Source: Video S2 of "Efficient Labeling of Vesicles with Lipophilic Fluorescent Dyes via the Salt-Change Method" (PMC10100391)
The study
The authors stain membrane vesicles with lipophilic dyes and test a "salt-change" procedure: vesicles are mixed with dye in low-salt buffer (NaCl below 20 mM), NaCl is then raised to about 150 mM, and the mixture is passed through a 0.2 µm syringe filter intended to take out free-dye aggregates. Samples are checked by total internal reflection fluorescence (TIRF) microscopy, which lights only particles near the glass surface.

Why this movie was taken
It compares dye doses for one sample, extracellular vesicles from the human natural killer cell line NK-92, all labelled by salt-change. Yellow is DiI, a dye that fluoresces much more strongly once in a lipid membrane. Three panels, left to right: 2, 0.67 and 0.2 µM DiI. No whole cells are filmed. The vesicles are probably free-floating in buffer rather than captured on the glass, but this is not stated for this movie. Printed clock 0.0 to 4.9 s, 50 frames (about 0.1 s apart). White scale bar in each panel; its length is not given for the movie.

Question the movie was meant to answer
Does the DiI concentration used for staining affect the number and brightness of fluorescent particles seen, and if so how?

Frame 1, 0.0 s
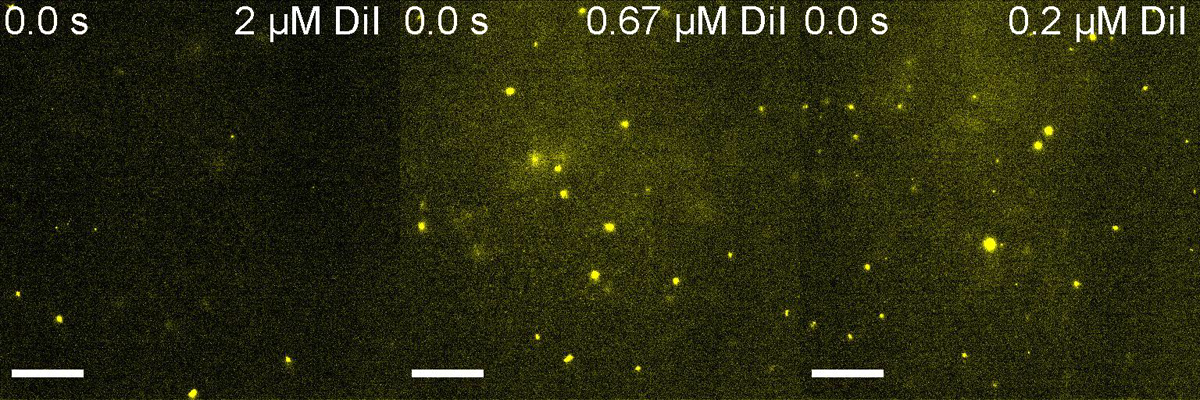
NK-92 cells, a natural killer line, shed extracellular vesicles: lipid-bilayer sacs, typically tens to a few hundred nanometres across, that carry membrane proteins and cargo to other cells. DiI is a cationic dye with two long hydrocarbon tails that lodge in the bilayer, where it fluoresces strongly. In water those tails also drive DiI to clump. Low salt probably keeps the charged dye dispersed while vesicles take it up; raising NaCl then screens the charge, so leftover dye should aggregate into clumps the filter can catch. The movie probes how much dye this scheme tolerates.

At the start, vesicle-like particles are sparsest at the highest dose: only a handful of clear spots at 2 µM, against roughly twenty or more at 0.67 and 0.2 µM. The two lower doses also have a brighter diffuse haze, perhaps from labelled particles or dye deeper in solution. Sharp spots are probably particles close to the glass, and the blurred patches particles farther away or moving. Spot brightness varies widely within each sample, as expected if vesicles differ in membrane area and dye load, though a residual dye clump could look the same. Excess DiI may have drawn dye or vesicles into aggregates lost on the filter, but one field per dose cannot show that.

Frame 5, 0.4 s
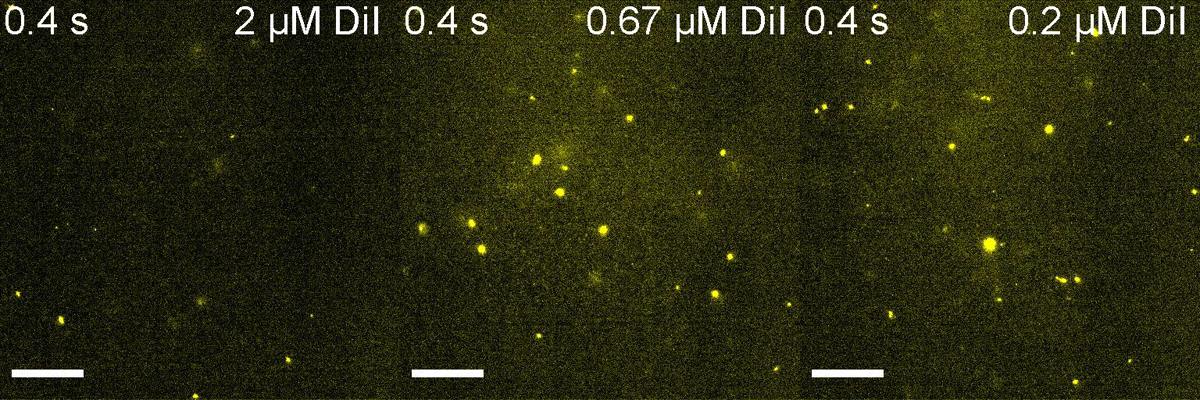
The labelled particles are mostly free in the buffer, and Brownian motion carries them toward and away from the glass within tenths of a second. At 0.67 µM, a faint blurred patch left of centre sharpens into a bright spot, while a bright particle lower down fades to a haze in nearly the same place. That fits movement in depth through the decaying TIRF field better than dye gain, loss or bleaching. Other spots shift sideways, appear or vanish, with no shared drift.

A few barely move, including the brightest particle at 0.2 µM and several of the few spots at 2 µM. These are probably stuck to the glass, though the faintest, pinpoint ones could be camera pixels.

At 2 µM a few visitors appear briefly and leave, yet the sample stays sparsest, so the dose difference outlasts this turnover. My earlier note tied brightness to membrane area and dye load; depth clearly contributes too, so one frame cannot rank staining per vesicle.

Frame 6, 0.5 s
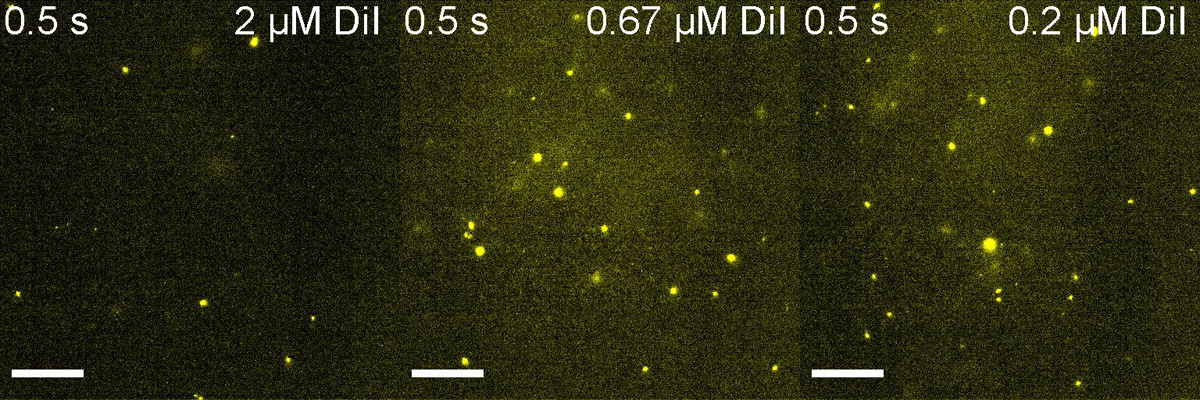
Brownian motion keeps exchanging the vesicle-like particles near the glass, and 0.1 s is enough to replace part of each visible set. At 0.67 µM, two neighbours change in opposite directions: a faint one brightens with only a slight sideways shift, while the brighter one beside it dims in place. A lamp fluctuation would move both the same way, and bleaching cannot brighten a particle, so each has probably moved in depth on its own, though a swap between particles cannot be excluded.

At 2 µM, one clear spot disappears, a blurred one sharpens and two bright ones arrive. The highest dose has therefore not left only dim particles; its brightest visitors look comparable to many at the lower doses, but there are still fewer of them. That fits particle loss better than poor staining, though it cannot separate lost vesicles from removed dye clumps.

The brightest 0.2 µM particle stays put, as an adhered particle would.

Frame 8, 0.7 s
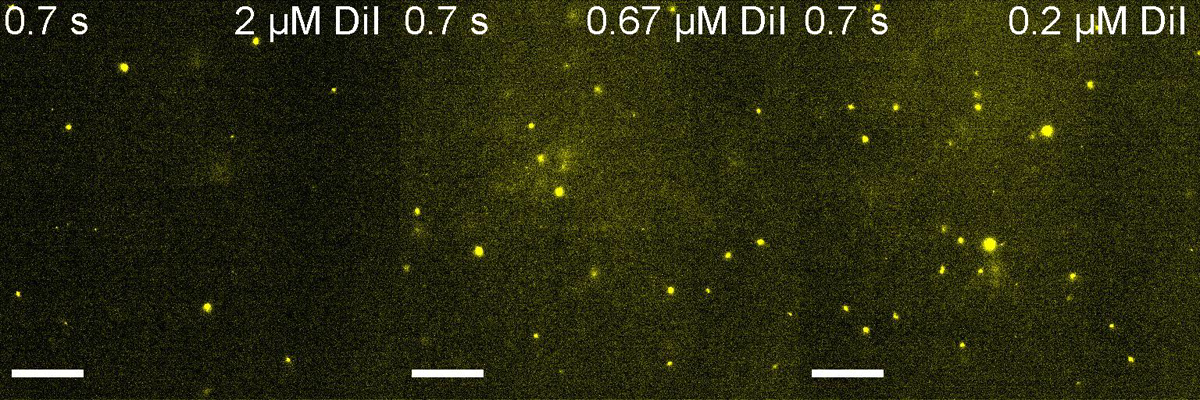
Brownian motion continues to replace much of the visible vesicle-like population. At 2 µM, a bright particle in the lower middle fades and brightens again within about 0.2 s, shifting only slightly. Irreversible bleaching cannot explain that recovery, so the particle most likely moved away from the glass and back, though a second particle taking its place is possible.

At 0.67 µM, two small particles beside a larger one both vanish while the larger one barely moves. These neighbours were therefore probably not one rigid aggregate, and the larger particle may be bound to the glass or simply diffuse more slowly.

Some blurred patches, including one at 2 µM, linger in place. They are probably larger, slower particles out of focus, which would mean light reaches deeper than a strict evanescent field; I earlier attributed the brightness changes to that field alone, but defocus may contribute.

Despite several arrivals, 2 µM still shows the fewest clear particles.

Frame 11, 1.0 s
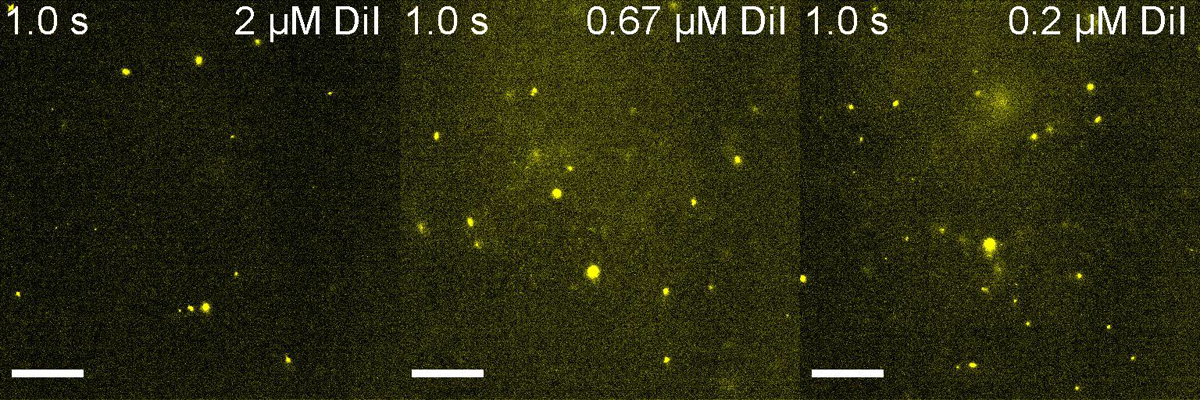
Labelled particles are drifting into and out of the illuminated, in-focus layer by Brownian motion, and some journeys are slow enough to follow. At 0.67 µM, one faint blurred particle brightens steadily over 0.3 s, barely shifting sideways, and becomes the brightest there. At 2 µM, a dim haze sharpens into a clear spot, supporting my idea that some lingering patches are out-of-focus particles. A free particle should wander sideways as far as in depth, so such steady positions suggest small depth changes or slow, probably large particles.

At 0.2 µM, the second-brightest particle fades stepwise while its neighbour rises and then falls, again pointing to separate motion rather than bleaching. A broad glow also appears near the top, perhaps a large particle deeper in the buffer; the brightest particle remains fixed.

With these arrivals and losses, 2 µM is still sparsest, but its gap to 0.67 µM has narrowed, so single-frame counts exaggerate or hide dose effects.

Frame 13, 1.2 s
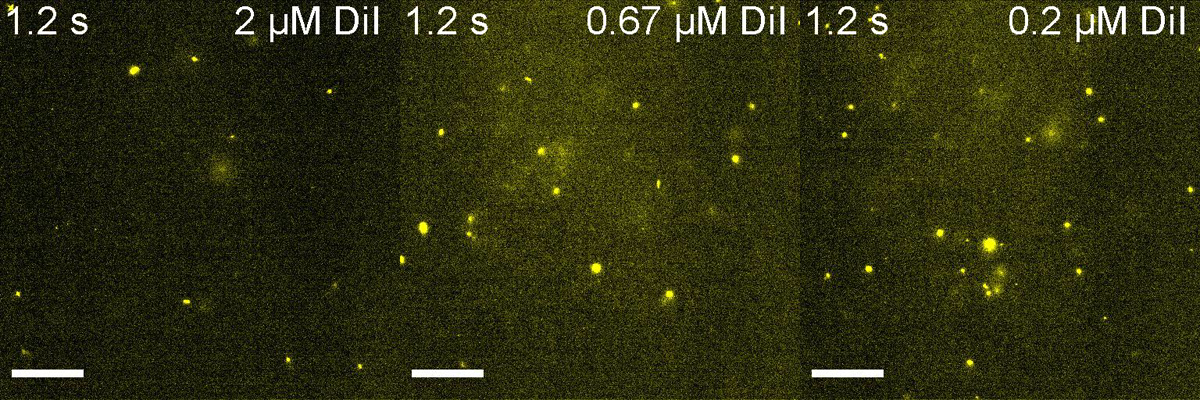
Single labelled particles are changing depth independently. At 0.67 µM, a faint particle near the left edge brightens over two steps without shifting, while a neighbour brightens and then gives way to two faint spots, and the one that was brightest dims a little. At 2 µM, the bright particle in the lower middle drops within 0.1 s to a haze that persists in place. It has therefore probably moved out of focus rather than bleached. A broad blur also builds in the middle of that sample, perhaps a large particle deeper in the buffer.

At 0.2 µM, a small blurred particle spreads into a wider glow without moving sideways. Defocus explains that better than a decaying evanescent field alone, strengthening my suspicion that light reaches deeper. The brightest particle stays put but loses a short tail, probably a second particle that had overlapped it.

2 µM still has the fewest sharp spots, but the gap to 0.67 µM has narrowed further, to about 8 moving spots against 14, mainly because particles at 0.67 µM have left focus. With so few spots per field, that is what random turnover could produce.

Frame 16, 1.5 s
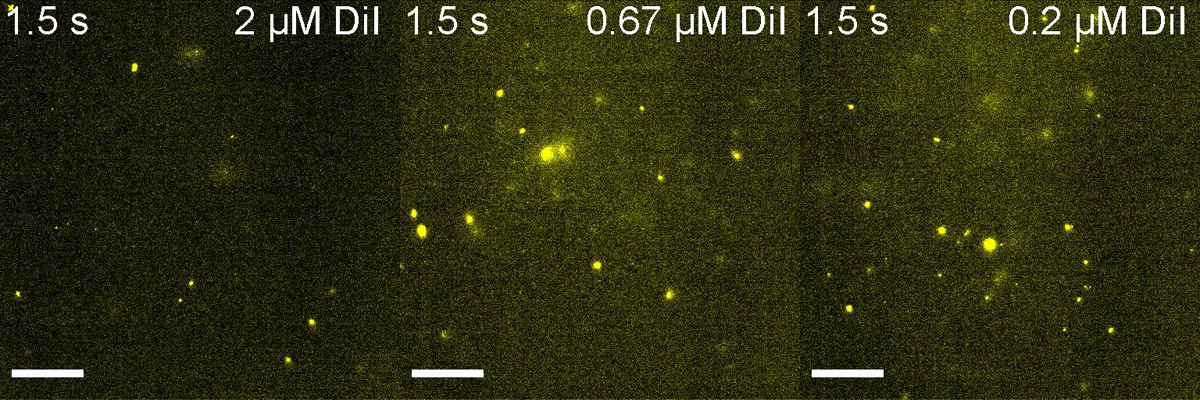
Brownian motion keeps refreshing the near-glass population, but at 0.67 µM two labelled objects now change together. The particle left of centre blurs, then brightens over about 0.2 s into the brightest there, while the hazy patch beside it brightens too, with little change in spacing. Unlike the earlier neighbours that changed in opposite directions, these could be linked in one large cluster, perhaps of vesicles or of vesicles and dye, rising toward focus. Two separate particles approaching by chance would look the same. A lamp fluctuation is unlikely, since a nearby particle below them fades to haze and stays dim.

At 2 µM, the bright upper-left particle loses much of its light almost in place, a small one near the top spreads into haze, and a new one sharpens at lower right. Turnover there is active, yet clear particles remain fewest.

At 0.2 µM, a sharp upper-right particle blurs while the brightest stays fixed without obvious dimming, so bleaching is probably minor so far.

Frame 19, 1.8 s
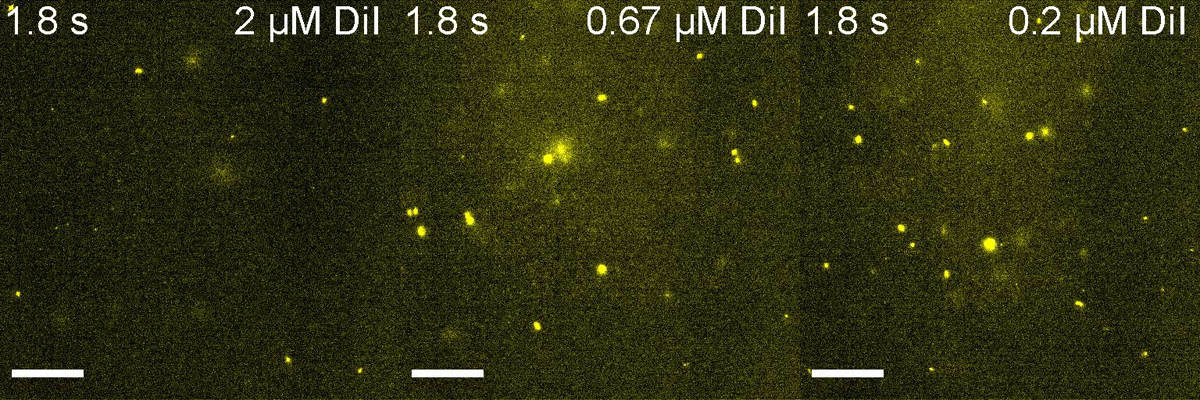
Labelled particles keep exchanging with the buffer, and the pair left of centre at 0.67 µM now separates in behaviour: the sharper member shrinks and dims while its hazy neighbour stays and then brightens, as a small particle briefly appears at its edge. This weakens my suggestion that they form one linked cluster. Separate particles approaching by chance now fit better, though a tumbling cluster could still tilt one part out of focus.

At 2 µM, almost all the mobile particles leave by 1.7 s, leaving little besides two spots that hold their positions and are probably stuck to the glass. The upper-left particle nearly vanishes, then returns almost in place by 1.8 s as two others arrive. That recovery again argues for movement in depth, or replacement, rather than bleaching.

The 0.2 µM sample also turns over quickly, yet arrivals roughly replace losses. The scarcity at 2 µM therefore probably reflects fewer detectable particles in solution, not merely fewer stuck ones.

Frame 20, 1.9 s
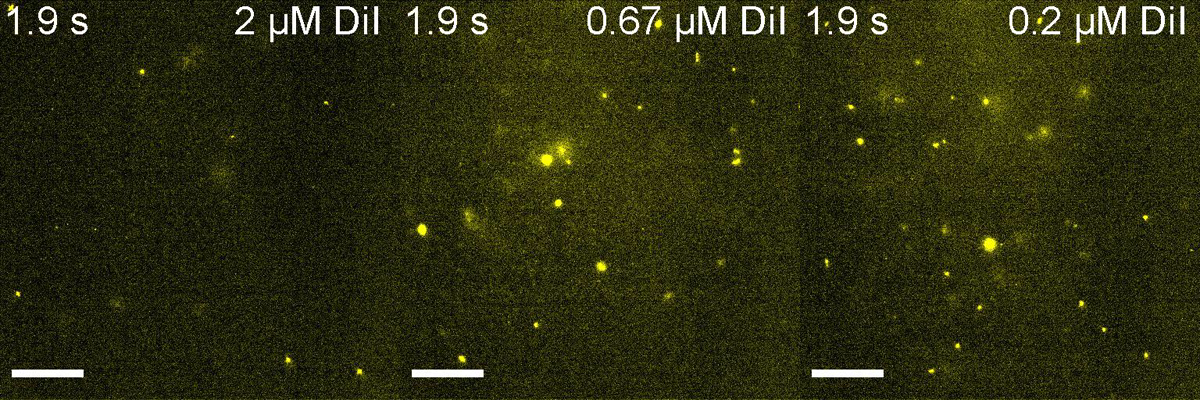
Labelled particles keep swapping depth one by one, and the pair left of centre at 0.67 µM moves further out of step. The sharper member regains brightness while its hazy neighbour shrinks slightly, and a small particle is again distinct at the haze's edge. Separate particles still fit better than one rigid cluster, though repeated visits to that spot leave a loose association possible.

A two-lobed particle farther left does the opposite: both lobes blur together within 0.1 s, and the haze keeps roughly the same elongated outline. These could be two joined vesicles, or vesicle and dye, leaving focus as a unit, but one step cannot exclude coincidence. Just below the pair, a faint smear sharpens into a bright spot almost in place, again favouring movement in depth.

At 0.2 µM, sharp particles fade to haze as others arrive lower down, and the brightest stays fixed. At 2 µM, the few spots mostly hold position, with modest brightness changes and no strong replenishment.

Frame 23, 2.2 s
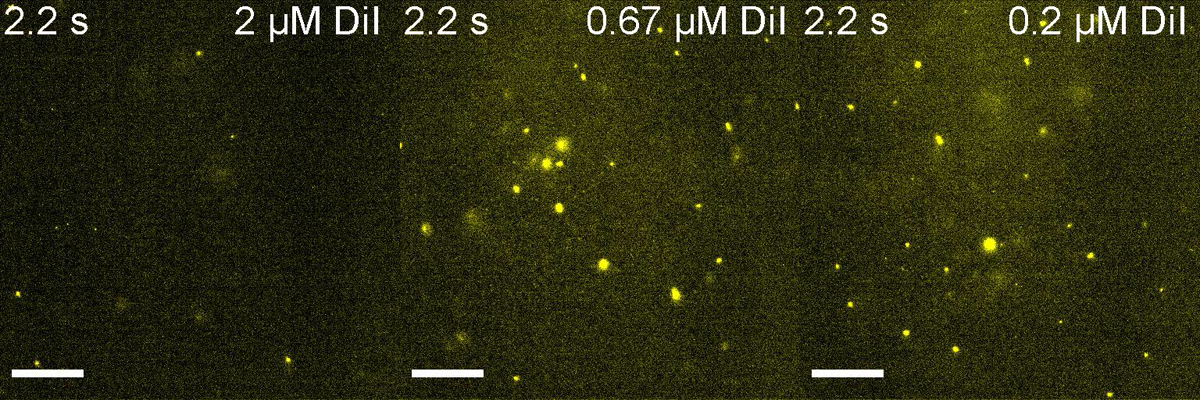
Brownian exchange continues, and at 0.67 µM two labelled particles cross in opposite directions. One to the lower right tightens from faint haze into a bright, slightly elongated spot over about 0.3 s, while the bright one near the left edge stays strong until 2.1 s, then blurs. Left of centre, the hazy member of the pair sharpens as its partner dims a little, so separate particles still fit better than a rigid cluster. The former two-lobed particle remains a single, rounder haze, leaving its possible linkage untested.

At 0.2 µM, two close spots dim, reappear touching, then look like one brighter elongated spot. They may have stuck together, but unresolved overlap would look the same. The brightest particle stays fixed, though its core is probably saturated, so my case for minor bleaching was weaker than stated.

At 2 µM, one visitor brightens until 2.1 s and fades, and a lower-right particle disappears. This sample remains sparsest, while the two lower doses look similar in number.

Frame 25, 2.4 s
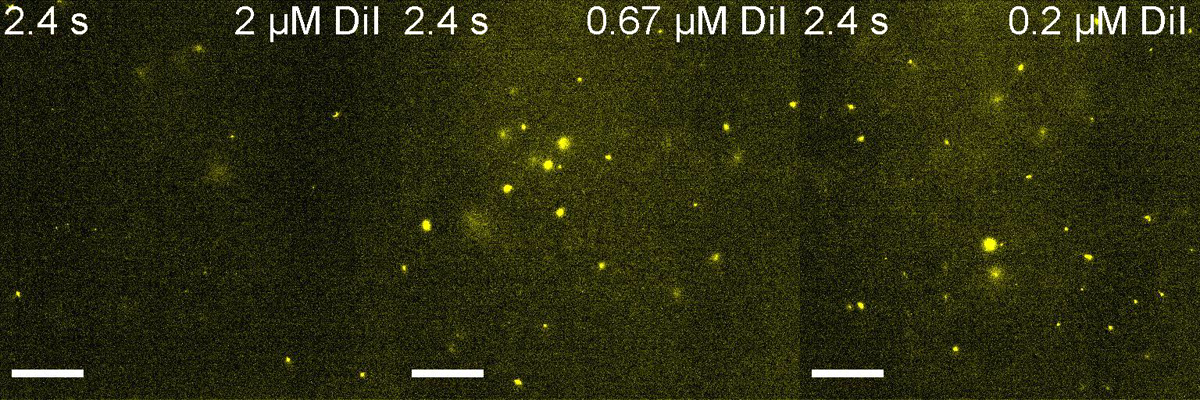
Brownian exchange continues, and it now undercuts my suggestion that two 0.2 µM particles stuck together. Their bright elongated spot drops within 0.1 s to one small spot, which persists in nearly the same place with faint haze beside it. One member probably left focus while the other stayed, so chance overlap fits better than lasting attachment. Lower left, a second particle appears beside an existing one, which then dims, again showing independent motion.

At 0.67 µM, the particle near the left edge returns to full brightness in place by 2.4 s, so its earlier blurring was probably reversible movement in depth rather than bleaching. Meanwhile the elongated particle at lower right shrinks to haze, and the bright one left of it dims a step later. Both members of the left-of-centre pair stay bright, leaving their relationship undecided.

At 2 µM, the visitor near the top that peaked at 2.1 s brightens again at 2.3 s and then fades, while the upper-left particle remains a faint haze and two others arrive on the right. The long-fixed spots remain, and clear particles are still fewest.

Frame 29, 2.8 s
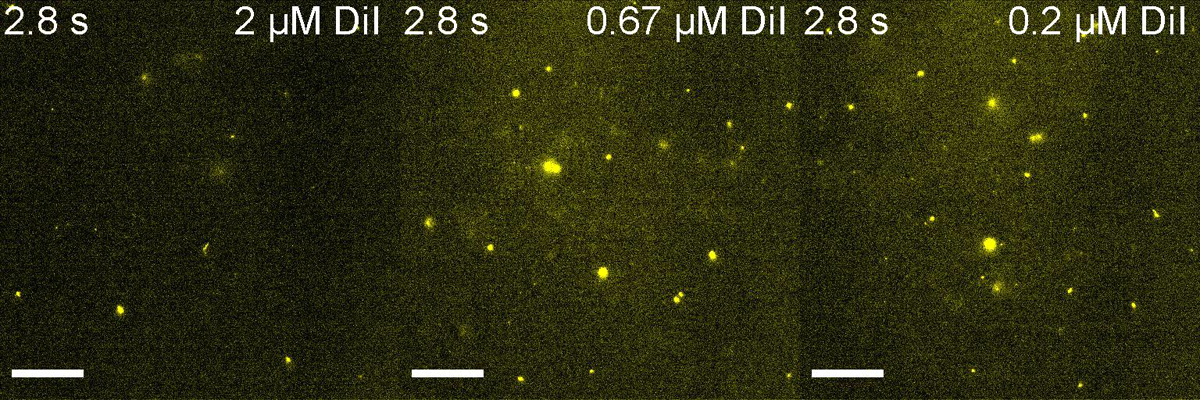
Brownian exchange continues, and it now settles the pair left of centre at 0.67 µM: the upper member fades to haze by 2.5 s and almost vanishes by 2.8 s, while the lower stays bright. They were probably separate particles, not a rigid cluster.

The survivor immediately gains a touching partner, probably the small spot beside it at 2.4 s brightening. This doublet holds nearly the same spacing for about 0.3 s, longer than the 0.2 µM overlap, so vesicles may have adhered to each other or to the glass, though two slow neighbours remain possible. Lower right, a haze sharpens into one spot, then two touching ones that shrink together by 2.8 s, hinting at another linked pair.

At 2 µM, three visitors leave focus. One arrives below and brightens in place, and another appears as a short streak, perhaps a small particle moving during the exposure. The fixed spots persist, but replacement stays sparse; both lower doses still hold clearly more particles.

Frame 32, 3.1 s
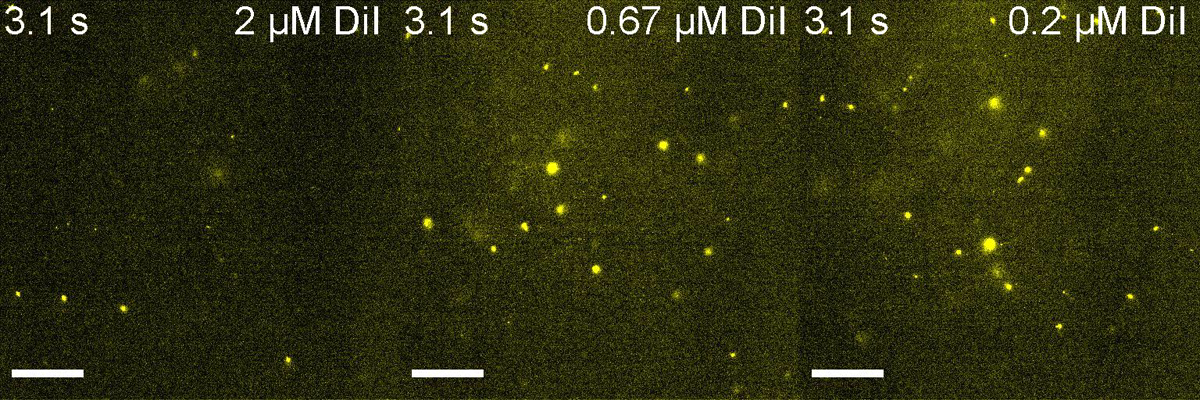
Brownian exchange continues, and it weakens my suggestion that the 0.67 µM doublet had adhered. Its smaller member merges into the larger one's edge and is gone by 3.1 s, leaving one round spot. Separate slow neighbours now fit better, though a linked pair rotating end-on would look similar. The lower-right pair blurs into a single haze by 2.9 s and stays that way, as a linked pair leaving focus would, but chance remains possible. Right of centre, a hazy particle sharpens almost in place and stays bright, while another sharpens just below the former doublet.

At 0.2 µM, an elongated two-lobed object dims at 2.9 s, then only its right lobe recovers, again suggesting that two particles had overlapped. The brightest stays fixed.

At 2 µM, several bright visitors arrive by 2.9 s, yet most fade or leave by 3.1 s; one lower-left newcomer remains. Even this burst of arrivals leaves that sample clearly sparsest.

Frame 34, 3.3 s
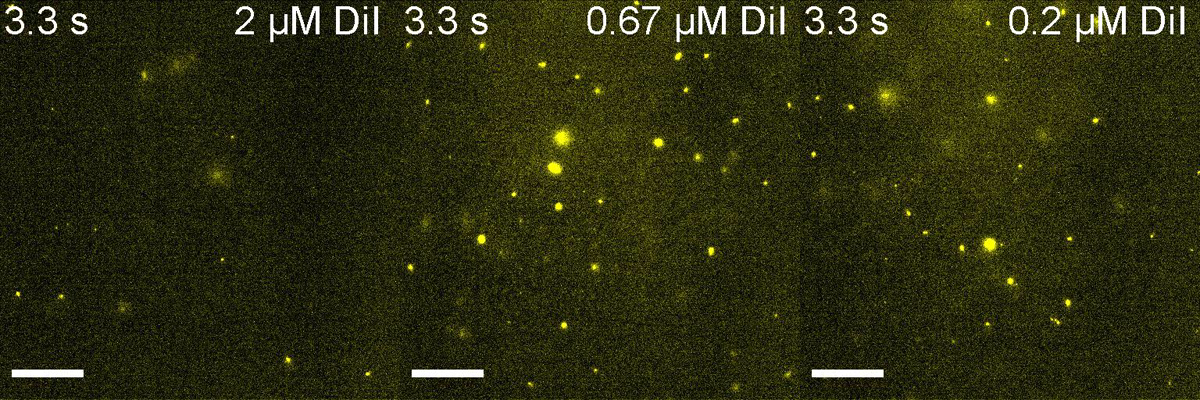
Brownian exchange goes on, and it reopens the pair left of centre at 0.67 µM, which I called settled. The upper member, nearly gone at 2.8 s, brightens from haze over about 0.2 s in its old position, while the lower stays bright at almost unchanged spacing. A rigid cluster is still unlikely, but two slow neighbours or a loosely tethered pair both remain possible. The recovery itself argues for return from depth, or replacement, rather than bleaching.

Farther left, one haze sharpens into a bright spot as the particle beside it blurs and fades, again showing independent movement. Several small particles also arrive near the top, so 0.67 µM now shows more sharp spots than at 3.1 s.

At 0.2 µM, a broad haze at upper left strengthens while a particle at upper right defocuses; the brightest stays fixed. At 2 µM, one lower-left particle blurs and another vanishes and then reappears, leaving few sharp spots and the same dose contrast.

